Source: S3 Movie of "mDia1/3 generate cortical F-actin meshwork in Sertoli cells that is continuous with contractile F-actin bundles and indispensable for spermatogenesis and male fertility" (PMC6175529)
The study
Formins are proteins that nucleate and polymerise actin filaments. The authors combine mouse knockouts of mDia1 and mDia3 with superresolution and single-molecule imaging, and ask what these formins do for the actin cytoskeleton of Sertoli cells, the somatic support cells of the seminiferous tubule, and for sperm development.

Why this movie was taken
It is part of the single-molecule speckle imaging of mDia3 in living cells. A primary cultured Sertoli cell from a wild-type mouse, on a coverslip, expresses EGFP-mDia3 after electroporation. Cells with low expression were chosen, and an area near the cell periphery was illuminated. TIRF microscopy shows the region just beneath the cell cortex next to the glass. Single panel, one channel, greyscale; contrast appears inverted, so darker spots should be EGFP-mDia3 signal. Images every 200 ms; the printed clock appears to be minutes:seconds and reads 00:11 at the end. The movie opens with a text title card. No scale bar is visible.

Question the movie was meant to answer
How do EGFP-mDia3 molecules at the cell cortex behave over time, and does their position change?

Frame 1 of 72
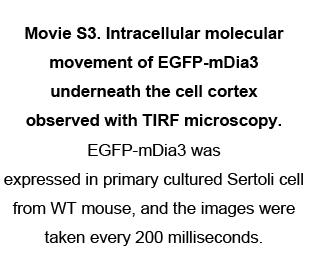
A Sertoli cell supports developing sperm through its actin cytoskeleton: bundled filaments at the ectoplasmic specializations anchor spermatid heads and reinforce junctions with neighbouring Sertoli cells, while a thinner cortical network underlies the membrane. mDia3 is one of the formins that can build such filaments. From work on related Diaphanous formins, the protein folds into an autoinhibited state until active Rho binds it; its dimeric FH2 domains then nucleate a filament and stay on the growing barbed end, while FH1 feeds in profilin-actin. In other cells, active mDia1 rides these ends over microns at up to about 2 µm per second, so 200 ms sampling should resolve such runs as steps of a few tenths of a micron.

The experiment asks whether mDia3 at the Sertoli cortex behaves likewise. Directed travel would suggest processive elongation; a speckle that stays put would suggest anchoring to membrane or existing actin; and brief appearances could reflect binding and release, movement out of the TIRF layer, or bleaching. Freely diffusing molecules would mostly blur into background.

The cell's state cannot be judged yet, because this frame is only the title card, naming EGFP-mDia3 beneath the cortex of a wild-type cell.

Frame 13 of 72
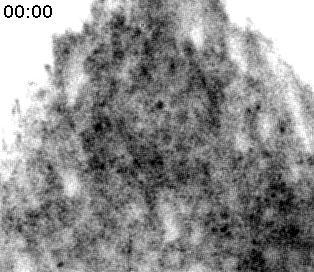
At the periphery of this Sertoli cell, mDia3 is spread through the whole cortex next to the glass rather than collected at the leading margin. Discrete EGFP-mDia3 spots, some isolated and some clustered, stand out from a grainy haze. The isolated spots could be single dimers or small groups held at the membrane or on actin long enough to register. The haze probably combines freely diffusing, largely autoinhibited mDia3 with spots too crowded to separate.

The signal reaches the ragged edge and its small finger-like projections, so mDia3 is present where membrane protrudes, though this does not show that it is building filaments there. Elongated pale patches, several pointing toward the margin, hold little mDia3. They may be sites where adhesions or thick actin bundles exclude it, or where the membrane lifts out of the TIRF layer.

This is the first view of the cell, at 00:00, so it sets positions only; anchoring and directed travel remain undistinguished.

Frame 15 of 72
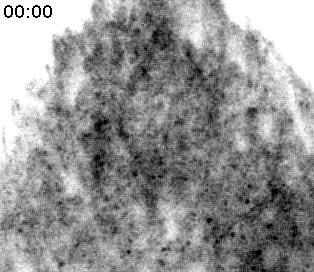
MDia3 in this cortex turns over within fractions of a second at the level of single spots, while its broader distribution holds. The dark isolated spot in the middle of the lamella is gone one frame (200 ms) later, with no matching spot close by that would count as a step. Toward the cell interior, new spots appear where others are lost, and few can be matched across the 0.4 s. Because gains accompany losses, bleaching alone does not explain this. Brief binding and release, fast movement or exit from the TIRF layer all could, and some single-frame spots may be chance overlaps of molecules or noise.

Denser mDia3 zones, including a cluster midway to the left margin, stay roughly in place despite flickering, so these regions probably keep recruiting mDia3 or lie closer to the glass. The pale patches and cell edge also persist, which fits stable adhesions, bundles or membrane contours. Directed travel remains unproven: spots are too crowded to link confidently.

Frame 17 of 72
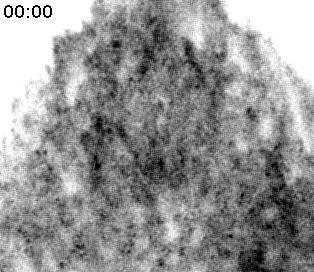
Some mDia3 at this cortex is held in place for a few hundred milliseconds, while much of the rest keeps exchanging. An isolated spot at the edge of the dense interior zone stays put for one more frame, fainter, and is then lost, as expected for brief binding ended by release, departure from the TIRF layer or bleaching. The compact cluster beside the two rounded pale patches remains throughout, though its shape flickers, so it is probably a site that retains or repeatedly recruits mDia3.

mDia3 also lines up in a thin streak running inward from the pale patch at the tip. The streak lasts all 0.4 s, clearest midway, so mDia3 may be decorating an actin bundle or a membrane ridge; without an actin label these cannot be separated. A fainter diagonal in mid-lamella, leading from the left dense zone toward the interior, varies in sharpness but stays denser than its flanks in all three frames, so it is probably a second lasting track rather than a chance alignment.

No spot makes a convincing series of directed steps, but three frames are too few to exclude processive elongation.

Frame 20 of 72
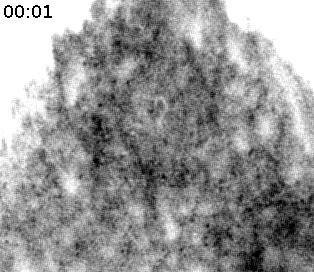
MDia3 keeps exchanging at individual sites, while certain places in the cortex go on holding it. The compact cluster beside the two rounded pale patches weakens, strengthens and weakens again over 0.6 s without shifting, which supports repeated recruitment or retention there, although movement toward and away from the glass could also change its brightness. By contrast, a distinct spot near the left margin is lost within 200 ms.

The streak inward from the pale patch at the tip also keeps its course, but its dense, thick stretch breaks up and becomes a thin, fainter line. A stable actin bundle or membrane ridge with a changing load of mDia3 would explain this. A second short diagonal, beside the dense cluster on the left, recurs along nearly the same path, so chance alignment is less likely for that one.

A dark point partway along the first streak appears for a single frame, too briefly to count as travel. The cell edge does not measurably advance, so these changes occur without visible protrusion.

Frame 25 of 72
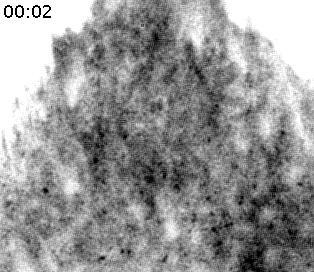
MDia3 now shows two behaviours side by side: some spots hold position, and at least one begins to travel. The isolated spot beside a pale patch near the left margin appears faintly, strengthens and is present in four successive frames (0.6 s), staying within about half its own width. A dimer riding a barbed end at up to 2 µm per second could have moved about 1.2 µm in that time, so anchoring or rebinding fits this spot better.

Deeper in the cell, inward of the interior pale patch, another spot moves tipward by nearly two spot widths over the last two steps. That is the kind of motion expected of an elongating dimer, although a few frames cannot show what drives it.

mDia3 also returns to the streak running inward from the pale patch at the tip. The streak sharpens, fades and sharpens again along the same path, which strengthens the case for a lasting bundle or membrane ridge with a changing mDia3 load. The dense zone midway to the left margin persists while its internal spots rearrange, and the edge shows no clear advance.

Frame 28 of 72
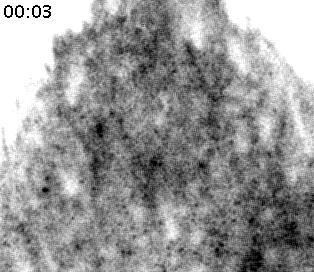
One mDia3 spot stays fixed while another keeps moving, so the cortex holds both retained and travelling mDia3. The isolated spot beside the pale patch near the left margin keeps its position, within its own width, through all four frames (0.6 s). A dimer riding a barbed end at 2 µm per second would have covered about 1.2 µm. The spot weakens, then recovers as a second appears beside it, so bleaching alone cannot explain the dip; mDia3 may be rebinding at an anchored site, or the membrane may be shifting within the TIRF layer. A close pair of spots deeper in the cell also recurs at the same place.

Inward of the interior pale patch, the travelling spot goes on tipward by about two more spot widths, fading as it goes. Steady displacement in one direction fits processive elongation better than repeated binding at one site.

The dense zone toward the left margin ends with a compact mDia3 accumulation, probably local recruitment. The streak from the tip extends furthest inward early, then thins along the same course. The left diagonal is clearest in one frame but stays faintly loaded in the others, as a lasting track would.

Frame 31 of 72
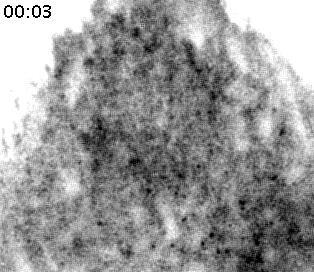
Anchored mDia3 can let go, or drop from view, abruptly. The isolated spot beside the pale patch near the left margin holds its place for one more frame, more than 1 s in all, then loses about half its contrast within 200 ms and sinks into the background without moving. Its close neighbour fades in the same step. Shared loss could mean one local patch of cortex released both or lifted from the TIRF layer, but coincident unbinding or bleaching is also possible.

Other mDia3 travels. Inward of the two rounded patches, one spot moves away from them by about two spot widths over the three steps, keeping a steady direction. If a spot is about 0.25–0.3 µm wide, as light microscopy would make it, that is near 1 µm per second, within the range for a formin elongating actin.

The streak from the tip blurs and then sharpens along the same course, and the dense zone toward the left margin spreads from its compact accumulation, so mDia3 keeps redistributing within persistent sites. The cell edge shows no clear advance.

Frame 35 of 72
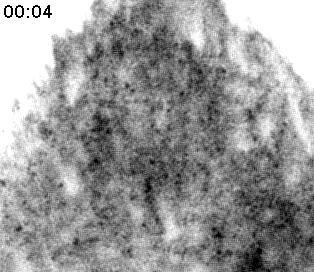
A single mDia3 spot now makes a directed run through this cortex. In the middle of the lamella, the spot advances inward, away from the tip, by about three spot widths over 0.8 s with no step backward. A second, fainter spot, inward of the two rounded patches, moves tipward over a similar distance. Runs in opposing directions argue against one cortical flow carrying both, and fit dimers riding barbed ends of differently oriented filaments, although actin is not labelled.

mDia3 also loads more heavily along a second line, which ends at the elongated patch in the cell interior. The line was already faintly visible; by 00:04 it is a narrow, dense streak along the patch's flank. It keeps its course while its densest stretch changes, so mDia3 is probably joining an existing bundle or membrane ridge. Two streaks tied to pale patches fit actin bundles ending at adhesions, but neither is labelled here.

Most isolated spots around that patch are lost within one or two frames. The tip streak alternates between thin and diffuse, the left dense zone persists while its contents rearrange, and the edge does not clearly advance.

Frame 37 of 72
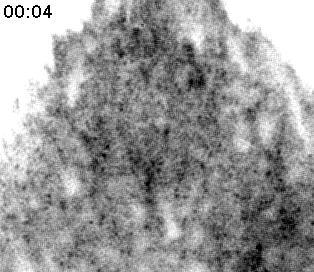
The travelling mDia3 spot in mid-lamella continues its run while mDia3 keeps concentrating at sites tied to the pale patches. The spot moves inward by a little more than its own width over 0.4 s and becomes conspicuous in the last frame, so what looks like a newly arrived molecule is probably the one already on the move. Its brightening could mean it settled closer to the glass.

On the tip streak, mDia3 gathers from a loose band into a compact accumulation partway inward, without leaving the streak's course. On the interior streak, the part alongside the patch fades for one frame, leaving a dense spot at its tipward end, and then a short line returns in the same place. This supports repeated loading onto a lasting bundle or membrane ridge, though flicker in distance from the glass could contribute.

Inward of the two rounded patches, a third elongated mDia3 accumulation shows in the last two frames, while the cluster beside those patches becomes fainter and more diffuse. Two sightings are too few to call this a transfer. The edge does not advance.

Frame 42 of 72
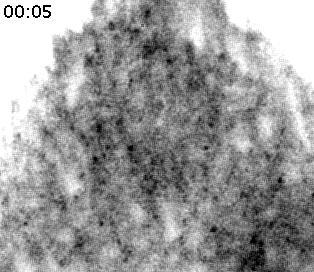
A travelling mDia3 spot finishes its run in mid-lamella. It moves inward for four more steps, about two spot widths, then weakens and is lost. From the frame where it first stood out, it has travelled about six spot widths in 2 s, probably 1.5–2 µm if a spot is 0.25–0.3 µm wide. A steady inward path of that length is hard to explain by rebinding at one place and fits processive elongation; its end could be release, bleaching or departure from the TIRF layer.

The interior streak keeps holding mDia3 for close to a second, then loosens into a broader group of spots. That fits mDia3 bound along a lasting bundle or ridge and then partly released, though a small lift of the membrane would look similar. The tip streak disperses sooner: its compact accumulation breaks up within 200 ms, and mDia3 later concentrates briefly at the end next to the pale patch. These out-of-step changes suggest local control at each site rather than a shared change in focus or illumination. The left diagonal returns along its old path, strengthening the case for a lasting track there.

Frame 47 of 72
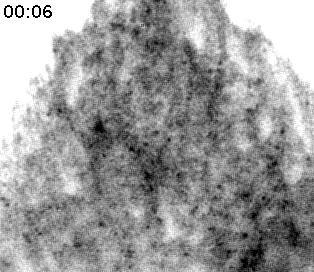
MDia3 is retained at one mid-lamella site while another molecule travels deeper in the cell. The spot between the left dense zone and the interior streak keeps its place, within about half its own width, for the whole second; a short diagonal line of mDia3 crosses the site for two frames. A dimer elongating actin at 2 µm per second would have moved about 2 µm, so anchoring or repeated binding fits this spot better, although its identity is uncertain while the line is present.

In the dense interior zone, by contrast, a spot moves tipward by about two and a half spot widths over the same second. Retained and directed mDia3 therefore coexist, perhaps as membrane- or bundle-bound and filament-elongating states.

The diagonal partly bridges the left dense zone and the interior streak, where mDia3 thickens beside the pale patch, so these sites may share a bundle or membrane ridge. The left diagonal recurs on its old course. mDia3 on the tip streak clusters partway inward, disperses, then forms a longer line from the pale patch, probably by reloading an existing track. The edge does not advance.

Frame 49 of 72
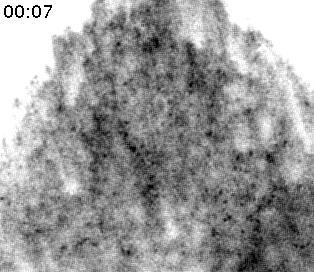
MDia3 stays at the mid-lamella site while the accumulation next to it loosens. The spot between the left dense zone and the interior streak keeps its position, within about its own width, through both 200 ms steps. If it is the same spot followed earlier, it has now been held for about 1.4 s, long enough for a dimer elongating at 2 µm per second to travel nearly 3 µm. That strengthens the case for anchoring, slow elongation or repeated binding there. By the end, mDia3 forms a short line tipward from it.

In the dense interior zone, the moving spot goes on tipward by a little more than its own width and weakens. It keeps the direction and pace of its earlier steps, as a processive dimer would.

In the left dense zone, the compact cluster breaks into a looser group within 200 ms, while the tip streak regains a dense stretch beside its pale patch. These opposite changes again favour local loading and release over a general focus change. An isolated spot nearby is lost in one step, and another, inward of the rounded patches, appears and holds for two frames.

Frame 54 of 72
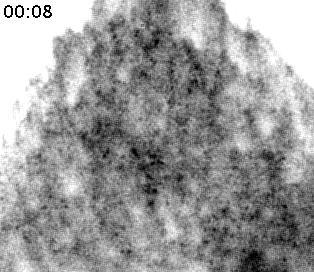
MDia3 keeps occupying the same cortical sites while its amount there changes within a few hundred milliseconds. At the mid-lamella site, mDia3 forms part of a diagonal line toward the left dense zone, fades to little more than background for about 0.4 s without leaving, then strengthens with the line and remains as a spot at the end. Partial release and rebinding on a lasting bundle or ridge would explain this, as would one molecule briefly lifted from the glass. The compact cluster in the left dense zone likewise forms, disperses, re-forms almost exactly in place and loosens again.

In the dense interior zone, the travelling spot takes about two more short steps tipward while fading and is then lost, which may be release from its filament, bleaching or exit from the TIRF layer.

Near the left margin, an isolated spot and a small cluster each hold position for two frames and are then lost. The tip streak spreads, then ends as roughly two strands inward from its pale patch, perhaps neighbouring tracks, while mDia3 regathers at the tipward end of the interior patch.

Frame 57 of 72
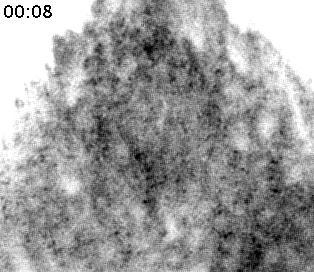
MDia3 spots are now moving in more than one direction. From the edge of the dense interior zone, one spot advances tipward by about two spot widths in 0.6 s, while another just inward of it moves the opposite way over a similar distance. Opposed motion so close together cannot be one cortical flow; it fits dimers elongating filaments of different orientation, although actin is not seen.

The mid-lamella spot also shifts, more slowly. It can be matched through all four frames and moves about one and a half times its width along the diagonal, away from the left dense zone. Since it first stood out at the previous position it has crept about three widths in nearly 3 s, which suggests slow elongation, sliding or flow along that track, or successive binding further along it.

Scattered spots between this site and the interior patch draw into a narrow band, probably reloading a bundle or membrane ridge that links them. In the left dense zone, mDia3 re-forms as a short line pointing toward the tip for three frames. A thin pale slit becomes clearer in mid-lamella, perhaps a local lift of the membrane. The edge does not clearly advance.

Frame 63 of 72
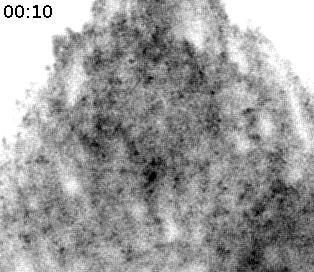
MDia3 makes its clearest directed runs in this interval. Between the tip's pale patch and the two rounded patches, a spot leaves the side of a stationary one and moves steadily toward the cell margin, about four spot widths in 1 s. At the edge of the dense interior zone, the tipward-moving spot covers another two and a half widths in 0.8 s before fading. Both cross the cortex at roughly 3 widths per second, about 0.8–0.9 µm per second if a spot is 0.25–0.3 µm wide, as fast processive elongation would predict; cargo-like transport cannot be excluded without an actin label.

Elsewhere mDia3 is retained. At the mid-lamella site a spot holds nearly still until the end, and a second spot, farther inward, moves little more than its own width over 0.8 s before thickening into a cluster. Binding to membrane or to stable or slowly growing actin, or rapid rebinding, would explain these.

In the left dense zone, the compact cluster recurs for 1 s, then loosens. The tip streak breaks into spots, condenses beside its pale patch and thins into a line on its old course. The edge does not clearly advance.

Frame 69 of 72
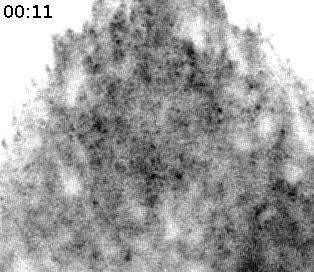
The travelling mDia3 spot between the tip's pale patch and the rounded patches keeps going toward the margin, covering another three and a half spot widths in 1.2 s. It slows somewhat and strengthens as it reaches a patch of cortex already rich in mDia3. The run now spans more than 2 s on one heading, which supports processive elongation over diffusion or chance linking.

mDia3 at the first mid-lamella site is lost within 200 ms, whereas the second site, slightly farther inward, keeps a spot after its cluster loosens. That spot remains within about its own width through all seven frames. If it is the one seen before the cluster formed, mDia3 has been held there for about 2 s, so anchoring, slow elongation or rebinding fits better than fast travel at this place. A neighbouring spot on the tip streak's side recurs at one position.

In the left dense zone, mDia3 spreads out, regathers compactly, then shrinks within one frame. The tip streak sharpens, breaks up and sharpens again before reloading beside its pale patch, out of step with the left zone, again favouring local exchange on lasting sites. The edge does not clearly advance.

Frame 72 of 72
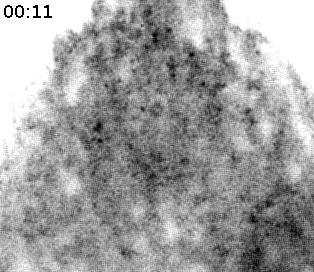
MDia3 ends the movie with both kinds of behaviour still in progress. The spot travelling toward the margin takes its last steps, about two spot widths, and ends inside a brighter patch of mDia3, where it is hard to separate. In all it has moved nearly ten spot widths in 2.8 s without turning back, probably 2.4–3 µm if a spot is 0.25–0.3 µm wide. Such a path fits a dimer staying on a growing filament end.

At the held mid-lamella site, a spot remains within about its own width for another 0.4 s, then becomes hard to separate from a diffuse group. Its neighbour toward the tip streak's side is lost, returns after 0.4 s at nearly the same place and is lost again, which fits repeated binding at a fixed site, although a brief lift from the glass is possible.

In the left dense zone, mDia3 loosens, then resolves into a compact cluster with a distinct spot just inward; both hold over the last 200 ms. The tip streak breaks into spots.

Across about 11 s, traceable mDia3 divides between retention and directed runs. Crowding leaves the share of each, and the binding partners, unresolved.

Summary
MDia3 belongs to a formin family that, in other work, is released from autoinhibition by Rho, nucleates actin and rides growing barbed ends. In this wild-type Sertoli cell, EGFP-mDia3 occupies the whole cortex near the glass from 00:00, as spots over a haze that is probably diffusing or unresolved protein. Many spots are lost within 200–400 ms while others appear; the overall signal falls only about 14% in 11 s, so bleaching alone cannot explain the turnover. A few hold position: one near the left margin for more than 1 s, until just after 00:03, one in mid-lamella apparently for about 2 s, between roughly 00:09 and 00:11, and one of a close pair deep in the cell in nearly every frame, by retention or rebinding.

Other spots travel. Several keep one heading for 1–3 s, in differing directions, at about 2.5–4 spot widths per second. The longest leaves a stationary spot near the tip streak at about 00:09 and moves toward the margin by nearly ten widths before the end.

Streaks outlast their molecules. Tip, left and mid-lamella lines, the last leading to the interior patch, lose and regain mDia3 on fixed courses. The cell edge and pale patches barely change.

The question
The movie answers this: mDia3 changes position in some cases and not in others. Frames 13–15 show fast turnover, frames 22–31 a stationary spot and its fading, frames 31–42 an inward run in mid-lamella, frames 42–51 and 54–61 tipward runs in and beside the dense interior zone, and frames 58–72 the longest run. If a spot is 0.25–0.3 µm wide, the runs are roughly 0.6–1.2 µm per second, the same order as the up to 2 µm per second reported for mDia1 in other cells. Processive elongation is the likeliest cause, because the headings differ and the edge and patches stay still, so a single cortical flow cannot carry them. One mid-lamella spot creeps about three widths in 3 s along its track, perhaps by slow elongation or flow. The missing scale bar and actin label leave true speed, molecule number and binding partner unresolved, and crowding makes fainter tracks uncertain. Loss may reflect release, bleaching or exit from the TIRF layer.

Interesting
1. Directed runs have mixed headings, including two opposed neighbours (frames 54–57). Cortical filaments probably grow in several directions, as would build a meshwork. Confidence is high that runs occur, moderate for elongation. Test: image mDia3 with a sparse actin probe, and add latrunculin or an FH2 mutant, which should stop the runs.

2. mDia3 repeatedly loads streaks ending at pale patches, out of step with one another. These could be actin bundles joined to adhesions. Confidence is high for the recurrence, low for the identity. Test: image mDia3 with LifeAct and paxillin, with a membrane marker to exclude ridges.

3. Retained, creeping and fast mDia3 coexist, and one run begins beside a stationary spot. Anchored mDia3 may be released into elongation by local Rho activity. Confidence is low, since one example could be chance. Test: track sparse HaloTag-mDia3 with a Rho sensor, and compare dwell times and run frequency with Rho inhibited or with constitutively active mDia3.

